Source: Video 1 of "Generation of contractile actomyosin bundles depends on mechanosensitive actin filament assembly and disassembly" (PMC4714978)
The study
The authors use live imaging, photobleaching, photoactivation and laser ablation in cultured human osteosarcoma (U2OS) cells to ask how contractile actin-myosin bundles form, and how actin behaves at the focal adhesions to which these bundles attach.

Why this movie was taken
It is part of the basic description of actin dynamics inside focal adhesions. The cell expresses GFP-actin (green, the only channel) and was plated on fibronectin-coated glass. Focal adhesions at the ends of dorsal stress fibres (bundles attached to an adhesion at one end only) were bleached with the 488 nm laser at full power for 1 ms, then followed by spinning disk confocal microscopy. There is no separate adhesion marker and the bleached area is not marked. The general FRAP protocol is five pre-bleach images, ten images every 0.5 s after bleaching, then one every 10 s, so frame spacing may not be even. The stated duration is 8.5 min. No clock or scale bar is shown. A companion movie films adhesions of ventral stress fibres.

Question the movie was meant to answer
After bleaching at the adhesion, does GFP-actin signal return, how soon, and in what spatial pattern?

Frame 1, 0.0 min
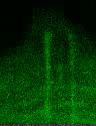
The cell anchors itself to fibronectin through integrin-based focal adhesions near its edge, and from these adhesions dorsal stress fibres run back into the cell. In earlier work on U2OS cells, these bundles were found to contain little myosin II and to lengthen by actin assembly at the adhesion, probably formin-driven, with filament barbed ends facing the adhesion and older actin moving inward. GFP-actin labels filaments and unpolymerised monomers alike, so the bundles stand out over a diffuse haze of cytoplasmic actin and fine meshwork.

Bleaching destroys fluorescence without removing actin. Returning signal must therefore come from new subunits or from unbleached filaments moving in. Growth at the adhesion tip should give a bright segment that starts distally and extends inward, turnover along the filaments should refill the zone evenly, and free monomer should return within seconds.

At present the cell has one strong bundle running from its interior to a blunt, slightly wider end just behind the thin, dim margin, where its adhesion presumably sits. A fainter parallel bundle ends at a similar level, and a short, weak one lies between them. The main bundle is unbroken up to its tip, so this is most likely a pre-bleach state, with actin filling the adhesion end.

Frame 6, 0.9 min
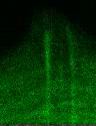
Both dorsal stress fibres hold a steady state: their distal ends stay at the same level behind the margin and their shafts stay continuous, so the adhesions appear firmly anchored. The transverse bands deeper in the cell do not move either. This does not mean the actin is static. If subunits were added at the adhesion while older filaments moved inward at the same rate, a uniformly labelled bundle would look just like this, which is why bleaching is needed. No dark gap has appeared at any tip, so the cell is probably still in its pre-bleach state.

The neighbouring bundle's tip, angled toward the main fibre, looks sharper in some moments and fainter in others, but its GFP-actin signal neither extends nor strengthens overall, so there is no sign of growth. These pre-bleach images were probably taken close together, which would leave little time for filaments to assemble or flow. The short bundle between them stays weak but keeps its place.

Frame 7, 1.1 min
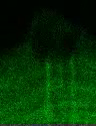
The laser has now bleached the GFP-actin at the adhesion ends of both dorsal stress fibres, which confirms that the earlier frames were pre-bleach. The distal part of each bundle goes dark in one step, together with the haze between and around them, while the proximal shafts keep their signal up to a fairly abrupt edge. Disassembly or detachment would be unlikely to erase two bundles and the surrounding cytoplasm together, and the thin margin ahead remains faintly visible in place. The filaments are therefore probably still there and still anchored, just unlabelled.

No bright segment has formed at either former tip, so new assembly is not yet detectable. The haze is also still dark, although free monomer should diffuse back within seconds; this is probably a very early post-bleach moment, or much of the haze is slower meshwork actin. The bright end of each shaft now marks older filaments, and its later movement would reveal any inward flow.

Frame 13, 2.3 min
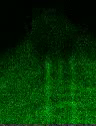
The actin bundles have not yet visibly regrown from their adhesions: no bright segment appears at the former tips, and the bleached ends stay dark. The labelled shafts still end at about the same level, so neither inward flow of older filaments nor outward spread of their signal is detectable. Even so, this does not show that the actin is static. The bleach fell after six frames, so if the movie follows the stated protocol, this interval covers only about 3 s rather than the labelled minute, too little for slow filament assembly to show.

The soluble actin behaves differently. The haze between the bleached ends regains about a quarter of its lost signal over the first few images and then levels off, as expected if unbleached GFP-actin monomer diffuses in within seconds. The larger part that stays dark is probably meshwork actin, or soluble actin depleted over a wider area. The transverse bands deeper in the cell, possibly contractile arcs, stay at the same level, so no inward pull is evident.

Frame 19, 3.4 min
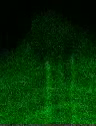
The actin bundles still show no clear new growth from their adhesions: no bright segment stands out at either bleached tip. The labelled shafts end at about the same level as before, and the transverse bands have at most begun to shift, so inward flow of older filaments is not yet clear. The weaker bundle's end seems to reach slightly farther toward the margin, but this comes and goes and is not evidence of growth.

The stated protocol would by now have switched to 10 s intervals, so this stretch probably covers about half a minute. In U2OS cells, actin in the lamella flowed inward at about 0.3 µm/min as radial stress fibres assembled (PMC3726642), so neither flow nor a new segment would yet have covered much distance.

The haze is the part that clearly changes: having levelled off, it climbs again to rather more than half of its lost signal between the bleached ends, consistent with monomer mixing in and with meshwork turnover. Haze returning before the bundles suggests that bundled actin exchanges more slowly than the soluble pool.

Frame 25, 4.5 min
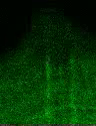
The dorsal fibres are only beginning to regain filamentous actin, while the actin behind them has started to flow inward. The main fibre shows a low rise of GFP-actin in its bleached stretch, about a tenth of its pre-bleach strength. Its most visible part is a weak streak in line with the bundle, just distal to the labelled shaft, and this remains tentative. New actin assembling along the adhesion would give such a rise, but patchy subunit exchange along old filaments, or incomplete bleaching at the edge of the zone, could look the same.

The transverse bands slip inward by a small but consistent step, close to a tenth of the bleached length, while the margin stays put. That makes retrograde flow of the lamellar actin more likely than drift of the whole cell. In other work arcs flow inward through myosin II activity (PMC3312244), but nothing here reports myosin. The bright ends of the labelled shafts have not visibly followed. If frames are 10 s apart here, this interval covers about a minute.

The haze between the bundles has by now regained more than half of its lost signal. That space was already dim before bleaching, so its darkness near the tips is no longer mainly a bleaching effect.

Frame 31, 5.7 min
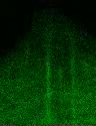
The adhesion ends of both dorsal stress fibres are regaining filamentous actin, which strengthens the earlier tentative sign of recovery. A faint line continues from the main shaft through the bleached stretch toward the margin, at about three tenths of its pre-bleach strength, and a weaker one extends beyond the neighbouring bundle. The bundles thus stay anchored and take up unbleached GFP-actin on the same axis.

The signal is spread along the stretch, with no bright cap at the tip. The transverse bands and the bright spot on the main fibre slip farther inward, clearly now, for a total of about a fifth of the bleached length since bleaching. If the fibres are carried inward at the same pace, actin added only at the distal tip could have filled no more than that fifth. Assembly at many sites along an elongated adhesion, or subunit exchange along existing filaments, therefore fits better; incompletely bleached filaments emerging as noise falls remain possible.

The bright end of the main shaft weakens but has moved little so far. The short bundle between them begins to lose signal at its distal end, with nothing refilling it.

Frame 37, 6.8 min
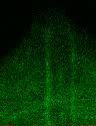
The dorsal stress fibres keep regaining filamentous actin at their adhesion ends while the actin behind them flows inward. The transverse band and the bright spot where it meets the main fibre move by about a quarter of the bleached length in this interval, the largest step so far. Either the flow has sped up or the frames here are farther apart. The margin and fibre tips hold their level, so this is flow relative to the adhesions.

The main fibre takes part. A bright spot leaves the old end of its labelled shaft and travels inward at about the same pace as the band, while the level it leaves stays labelled. Those filaments must have been partly replaced by new actin from the adhesion side. The recovered line reaches about two fifths of its pre-bleach strength and is briefly somewhat stronger near the former tip, though part of this sudden gain may come from compression.

The neighbouring fibre carries a distinct streak in its distal half, with a dimmer stretch behind it. If this fibre flows at the band's pace, most filaments now under the streak lay inside the bleached zone, so much of the streak is probably newly incorporated actin. The short middle bundle also slips inward, but its distal end is not refilled, as expected if no adhesion there supplies it with actin.

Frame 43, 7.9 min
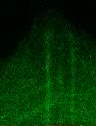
The dorsal stress fibres keep replacing bleached actin throughout their adhesion ends as older filaments move inward. The main fibre now carries a weak but nearly continuous line of GFP-actin out to its blunt former tip, at a little under half of its pre-bleach strength and more even along its length than before. The neighbouring fibre keeps its distal streak and the dim stretch behind it.

The streak stays at about the same level while the band, the bright spot on the main fibre and the short middle bundle all slip farther inward. A fixed streak on a moving bundle is what continual supply would produce: new actin enters along the adhesion and passes inward, and more replaces it. Subunit exchange along filaments could add to this, and the movie does not separate the two.

The old bright end of the main shaft now lies well inside its original level, and the stretch between is labelled again. Replacement still looks incomplete after several minutes, although general fading of the label lowers the signal everywhere. The bundles stay anchored while their actin turns over.

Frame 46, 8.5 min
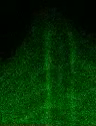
The dorsal stress fibres end the movie still anchored, with labelled actin restored along their adhesion ends at a dimmer level than before. The neighbouring fibre's recovered segment reaches toward the margin, angled as before bleaching, with a dim stretch behind it before its shaft resumes deeper in the cell. The main fibre's line reaches its blunt tip without a tip-only cap, and a shallower dim stretch separates its refilled part from the old bright end, which has travelled inward.

A dim stretch between new and old actin is what assembly with flow predicts: bleached filaments have left the adhesion and moved inward, with labelled filaments ahead of and behind them. The neighbour's dim stretch needs care, because that fibre was already weak at about this level before the bleach.

The arc junction edges slightly farther inward even in this short interval. Since the bleach it has moved about three fifths of the bleached length, yet both fibres are labelled along all of it. If the fibres keep pace with the arc, growth from the distal tip alone would leave the rest dark, so actin must also enter along the adhesion or exchange into existing filaments.

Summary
Dorsal stress fibres are anchored at adhesions near the cell margin. At 0.0 min, GFP-actin fills two fibres to their distal ends, and nothing moves before the bleach. By 1.1 min the laser has darkened both ends without visibly detaching them. The diffuse haze regains about a quarter of its lost signal within the first images and more than half by 3.4 min, probably through monomer diffusion and meshwork turnover. Filamentous actin returns later: a low, tentative rise at 4.5 min, about three tenths of the main fibre's pre-bleach strength at 5.7 min, and a little under half at 7.9–8.5 min, when both former tips are labelled.

Meanwhile the actin behind the adhesions flows inward while margin and tips hold their level. The flow is slight at 4.5 min, clear by 5.7 min and largest between 5.7 and 6.8 min; by the end a transverse band has moved about three fifths of the bleached length. The old bright end of the main shaft travels with it, and the level it leaves is refilled. This favours actin assembly at the adhesion combined with flow. Yet the flow is too short for tip growth alone to have refilled the whole stretch, so actin probably also enters along the adhesion or exchanges into filaments.

Frame spacing is uneven. At 10 s per image to the end, the movie would last only about 5 min rather than the stated 8.5, so some later images are probably farther apart, and labelled times and changes of speed are unreliable.

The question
Partly answered. GFP-actin signal does return. If the protocol held, the haze starts to recover within seconds and the fibres show a first weak rise about one to two minutes after bleaching (labelled 4.5 min); recovery is evident from 5.7 min and incomplete at 8.5 min. The signal spreads along the distal ends, with no narrow cap advancing from the tip; a slightly stronger tip on the main fibre around 6.8 min does not last. Inward movement of the old labelled shaft behind refilled actin supports assembly along the adhesion with flow, though subunit exchange can contribute. In the companion ventral-fibre movie a bleached bundle end also regains roughly half of its signal, so slow, partial return is not special to dorsal fibres. Without an adhesion marker, the recovered segment cannot be matched to the adhesion's length.

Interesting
1. Recovery outruns flow: labelled actin spans the whole bleached stretch of the main fibre by 5.7–6.8 min, when the transverse band has moved only about a fifth to under half of that length. Actin may enter at many sites along the adhesion rather than at one end. Confidence: moderate. Test: photoactivate actin in narrow stripes across the adhesion, with a paxillin marker, and compare stripe movement with fading.

2. The short bundle between the two fibres slips inward and its distal end is not refilled, while both anchored fibres refill theirs. An adhesion may be needed to supply new actin. Confidence: moderate for the difference, low for its cause. Test: repeat with labelled vinculin and with formin or VASP inhibition, and check with a second actin probe.

3. The arcs and the old part of the main fibre move inward at a similar pace, so they are probably coupled, as expected if arcs pull on dorsal fibres. The neighbour's dim stretch is weaker evidence, because that fibre was already dim near there before bleaching. Confidence: moderate for shared movement, low for what drives it. Test: label myosin II, track arcs and fibres by kymograph, and inhibit contractility.

